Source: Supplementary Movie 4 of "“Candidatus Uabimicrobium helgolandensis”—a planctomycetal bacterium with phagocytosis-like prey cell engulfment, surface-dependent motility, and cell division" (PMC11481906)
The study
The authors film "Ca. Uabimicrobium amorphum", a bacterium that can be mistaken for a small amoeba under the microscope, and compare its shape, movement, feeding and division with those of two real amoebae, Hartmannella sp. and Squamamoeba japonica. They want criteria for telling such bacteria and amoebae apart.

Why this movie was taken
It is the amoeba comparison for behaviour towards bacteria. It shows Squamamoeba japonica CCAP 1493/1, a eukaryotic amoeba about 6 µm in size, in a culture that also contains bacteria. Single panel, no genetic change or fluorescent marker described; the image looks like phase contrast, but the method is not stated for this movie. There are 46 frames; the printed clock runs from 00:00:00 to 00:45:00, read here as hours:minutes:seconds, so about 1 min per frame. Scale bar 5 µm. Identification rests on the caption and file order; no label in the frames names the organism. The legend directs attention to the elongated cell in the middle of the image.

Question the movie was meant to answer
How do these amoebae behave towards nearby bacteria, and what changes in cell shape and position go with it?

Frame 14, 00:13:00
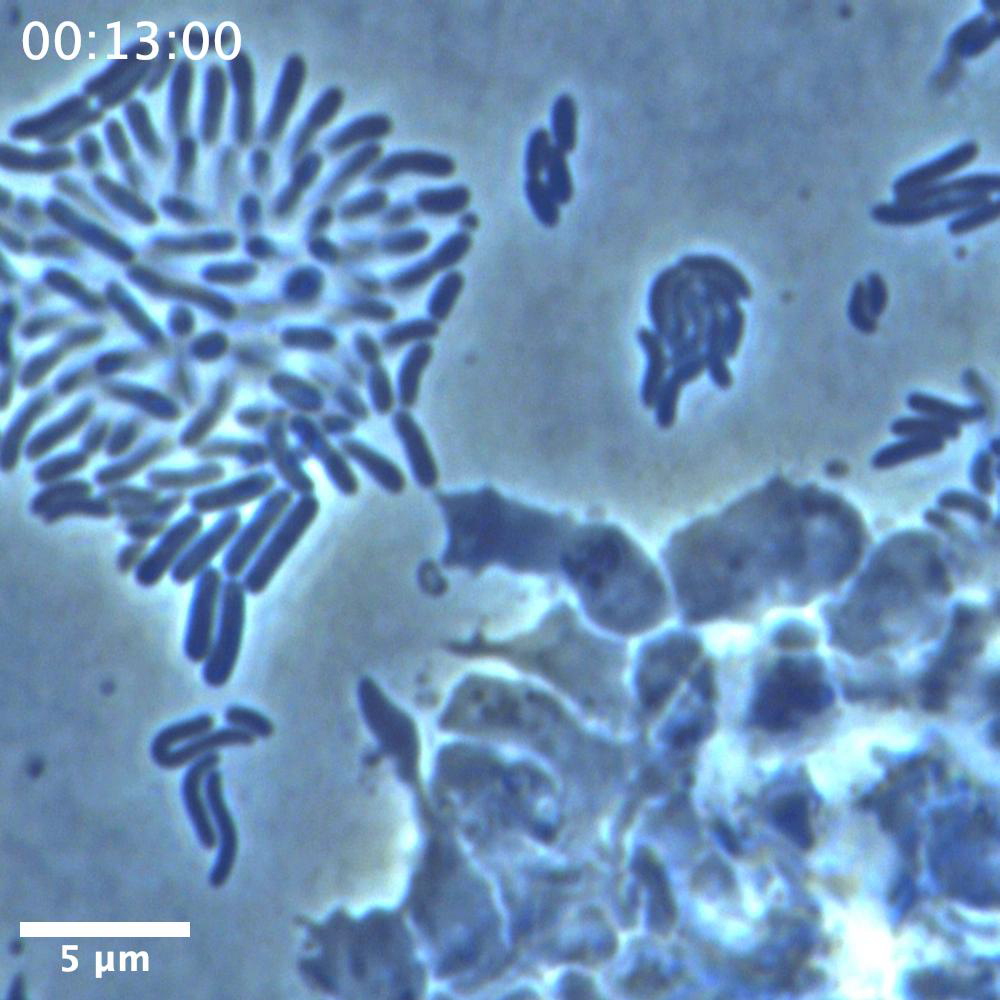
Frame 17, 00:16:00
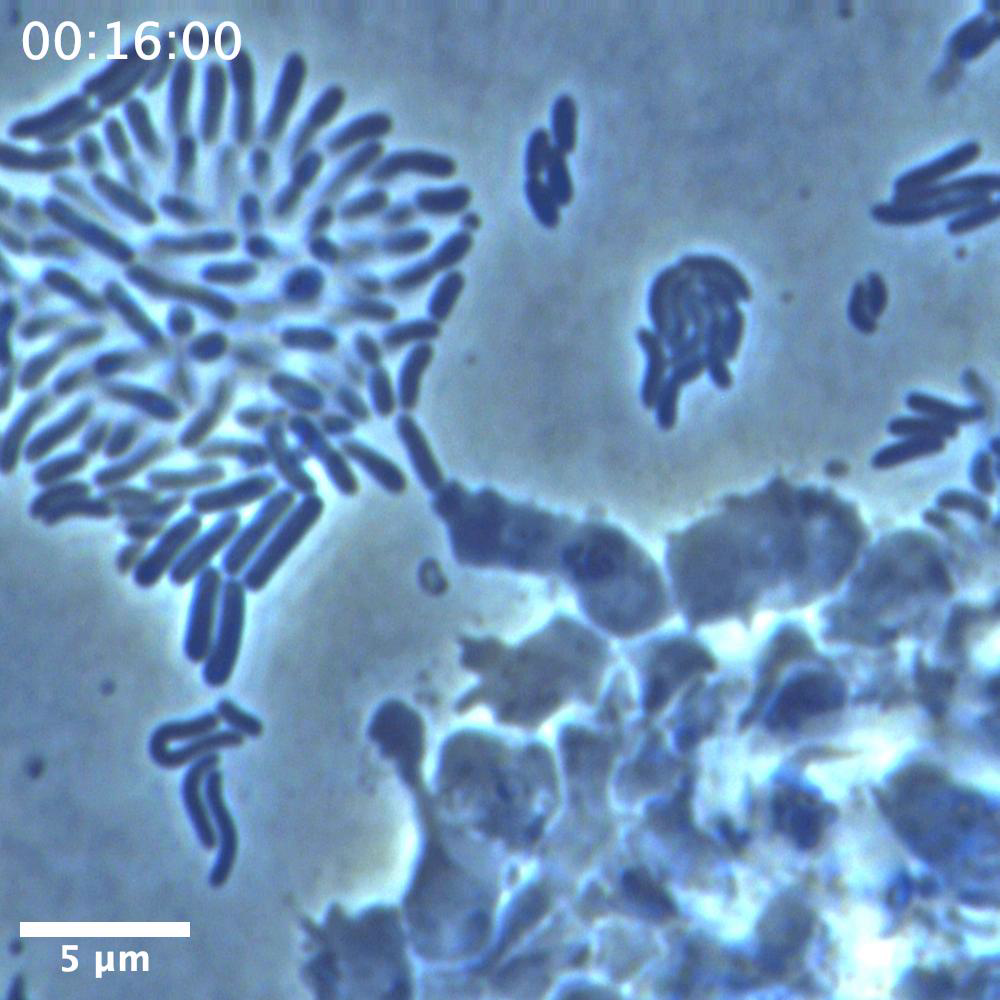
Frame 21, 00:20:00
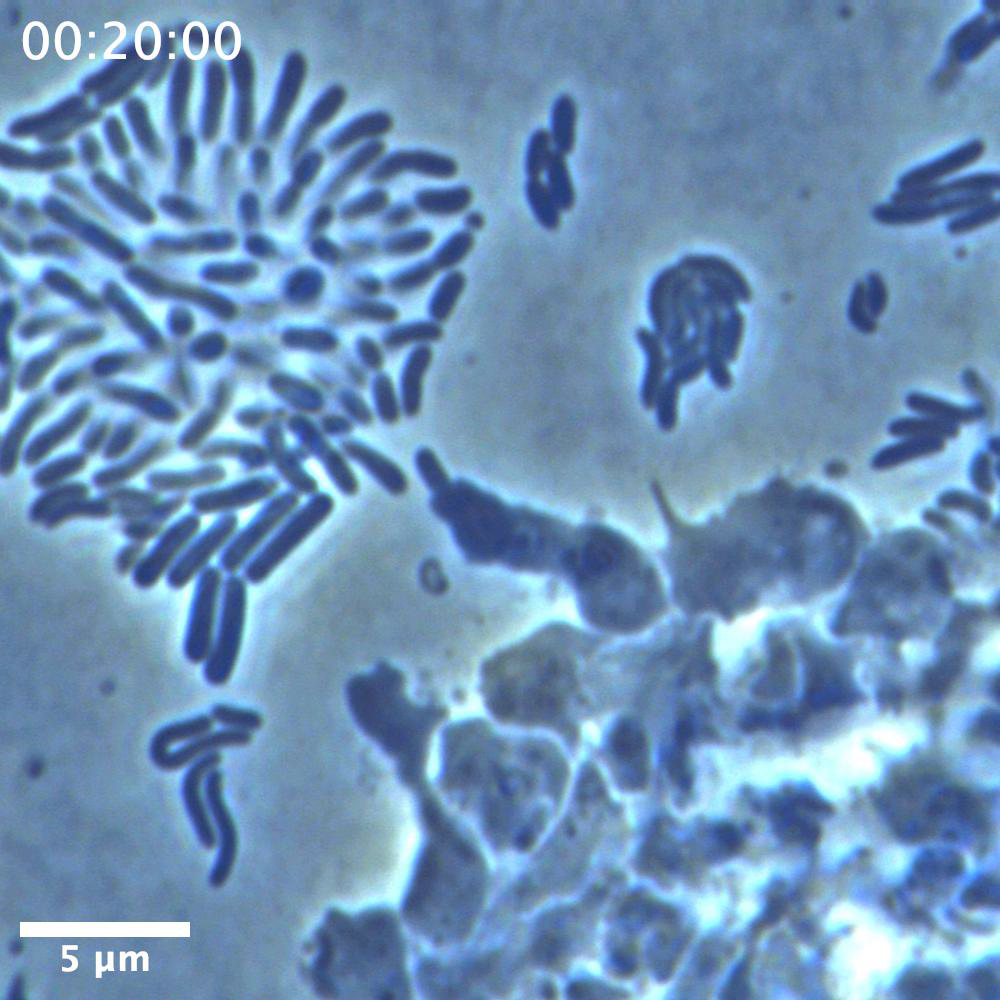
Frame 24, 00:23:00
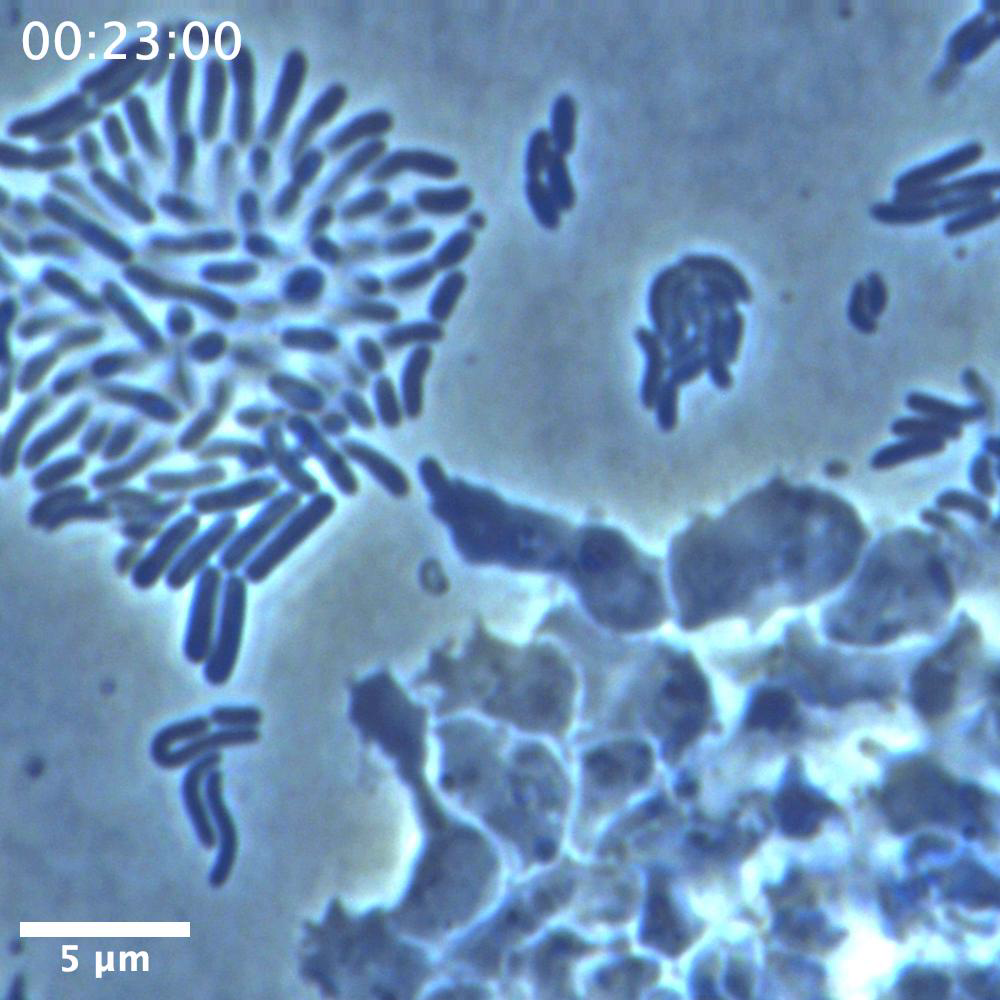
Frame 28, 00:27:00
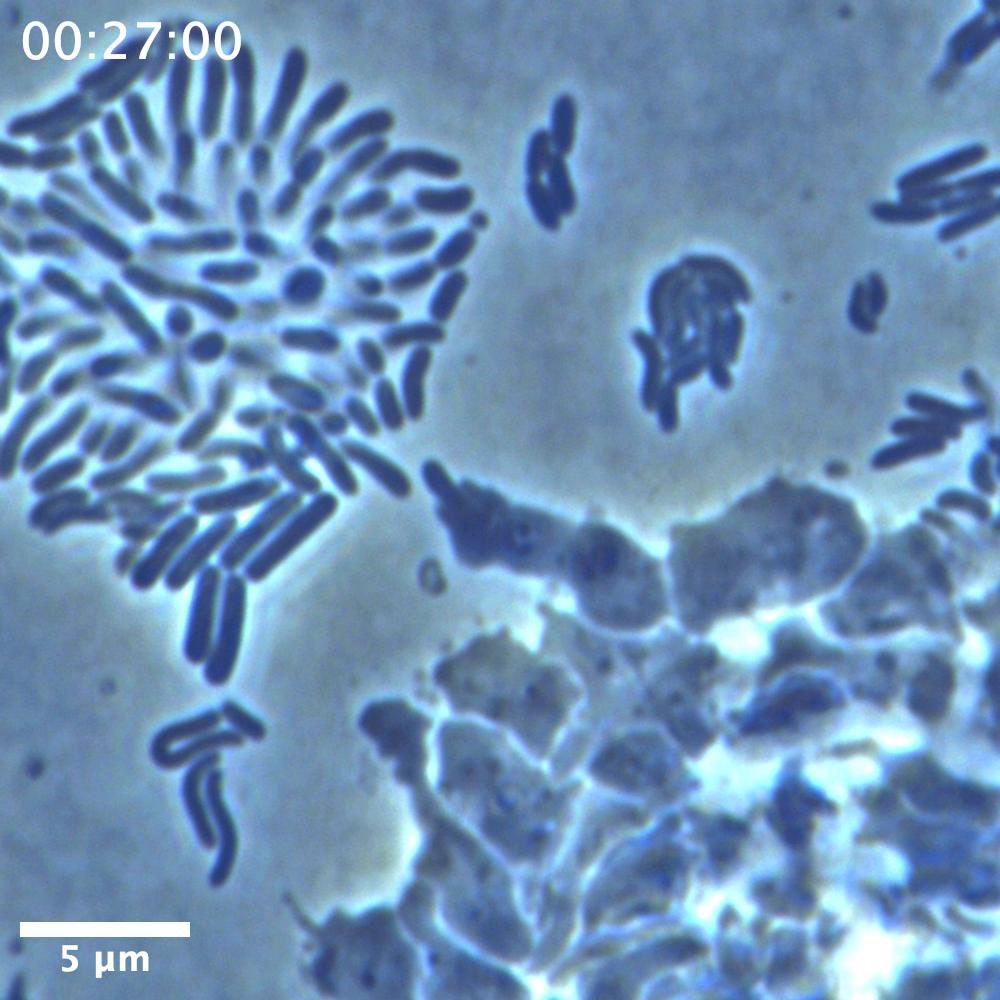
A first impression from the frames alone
Slow, reversible, end-first capture by an amoeba that does not travel. The amoeba touches a rod at about 00:13 and holds its end by 00:15-00:16. It draws the rod in, loses ground at about 00:19, 00:21 and 00:26, and no separate rod is visible by 00:30. The rear stays in place and the margin beside the rod barely advances, so most of the motion is the rod's. Phagocytosis is usually pictured as membrane advancing around prey. Here pulling with repeated slippage seems to dominate for over ten minutes. Adhesion plus actomyosin traction is inference, because nothing is labelled. Colony resistance, a weak grip or rod geometry could each explain the slips.

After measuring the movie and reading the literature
Amoeba draws in prey that slips back
In the one capture filmed, a tiny amoeba reached out about 0.7 micrometres to the end of a bacterium at a colony's edge and drew it in over about 13 minutes, during which the bacterium slid back out three times by 0.3 to 0.8 micrometres.

This report rests on one capture by one amoeba. Tests for its cause (force or actin reporter, isolated-rod control, z-stack) cannot be run on this file, and the paper's Fig. S2B could not be seen.

The movie was made to show that Squamamoeba japonica eats bacteria. It does, but less smoothly than 'extends and takes up'.

For twelve minutes the elongated amoeba and the nearest rod of the large colony barely change position. At 00:12 a thin protrusion touches the rod's near end, and by 00:16 the lamella has advanced about 0.7 um along the rod's axis. The authors' 'extends towards the bacterium' is right for this phase, and the first reader's 'margin barely advances' is wrong for it.

Then the roles change. Between 00:16 and 00:28 the margin fluctuates but makes almost no net progress, while the rod's outer end travels a net 1.8 um into the cell. At 3 of 3 claimed times it moves back out: 0.41, 0.84 and 0.32 um at 00:19, 00:21 and 00:26, against a pre-contact scatter of 0.02 um. After the first two the rod shows nearly its whole length, which excludes tilt for those. The stage is still and the cell's rear stays put.

What resists is not settled. Neighbouring rod tips follow the captive's steps (r = 0.87 and 0.84), as do the nearest patch (r = 0.92) and the next on the pull line (0.76). Against this, the nearest patch reverses at only 2 of 3 slips, by under a pixel; three other close patches do not follow; and one neighbour was already drifting before contact. About 34 patches were compared without correction. At the third slip the lamella itself retracts 13 px, so loss of grip fits that one better. A link to the colony, a weak grip, direct pushing by the returning rod and the bacterium's own motility all remain open.

Force, adhesion and membrane topology are inference: nothing is labelled, and one frame per minute can hide further slips. In Movie S1 the bacterium Ca. Uabimicrobium also holds a rod end-on and then draws it in, with no reversal visible by eye in one event.

The paper reports the uptake and that amoebae often let bacteria escape; the passages read do not mention slips or colony movement. Long grips, recoil, pulling and sudden release are known for macrophages, so this is a new example of a known kind. The colony moving with its captive is only a lead. Decisive test: 1-2 s imaging of labelled colony-bound versus isolated rods with the amoeba's membrane marked.

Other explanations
1. Weak grip or lamella retraction without a colony link (about 35%). FOR: slip 3 comes with a 13 px margin retreat and no colony reversal. AGAINST: at slips 1 and 2 the margin is steady or advancing and the nearest patch steps back.
2. The bacterium's own motility or pili move it outward (about 12%). FOR: the colony is alive; a rod at lower left changes position with no amoeba touching it (by eye, not measured). AGAINST: before contact this rod's steps had an sd of 0.75 px. No motility control exists.
3. The rod slides over or under the lamella (about 8% as sole cause; partial overlap is likely). FOR: pale lobes flank it at f20, f22 and f27; no z-stack. AGAINST: it does not reappear as a rod after f30, although a nub lasts to f35.
4. Tilt or focus change (about 5%). AGAINST: full length returns at f20 and f22 and outlines stay sharp. Not excluded for slip 3.
5. On the neighbours only: gap-filling growth, direct pushing, or phase-halo bias. FOR: drift before and after capture; halos can shift edges. AGAINST: step-by-step match in a patch that excludes the captive. Not excluded.

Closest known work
NEAREST OPENED: PMC3791455 (passages read), macrophages and surface-bound E. coli. Same: protrusion first, long grip (up to 40 min), prey resisting, fimbriae that can recoil. Differs: no inward movement of sessile bacteria by filopodia; a lamellipodium went underneath. It cites Kress et al. 2007 on filopodia pulling in discrete steps; that paper could not be opened.
PMC8585483 (passages read), macrophages and soft beads. Same: early pulling forces, sudden 'popping' release. Differs: bead recoil, no colony.
PMC7416115 (passages read): Dictyostelium needs RGBARG to engulf elongated bacteria; about cup shape, not slips.
PMC12273632 (review, passages read): contractility and cup closure; its reference list includes sinking phagocytosis.
PMC7763514 and PMC13695109 (search abstracts only): bacterial resistance to amoebae, other mechanisms.
Nothing relevant was found for Squamamoeba.
LEFT AS NEW: the measured slips in this species (1 event), and, as an untested lead, neighbours moving with the captive.

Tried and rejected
Stage drift as cause of slips: rejected. Tilt: rejected for 2 of 3 slips. Slips as mirror of margin motion: rejected overall (r = -0.17), but the margin contributes at f27. First rod tracking merged captive and neighbours and was redone. A patch script failed and was replaced by a gradient method that recovered an imposed 0.5 px shift as 0.501. Its permutation test ignores serial trend and is not corrected for the patches compared; the tips and the nearest patch are parts of the same rods, so they are not independent. Only the 26 nearest and 8 farthest patches were printed; middle-distance ones are unexamined. A second rear edge and a distant rod tip failed to track. Free rod at lower left: by eye only. No calls remained for further tests. Literature is openly licensed papers by keyword only.

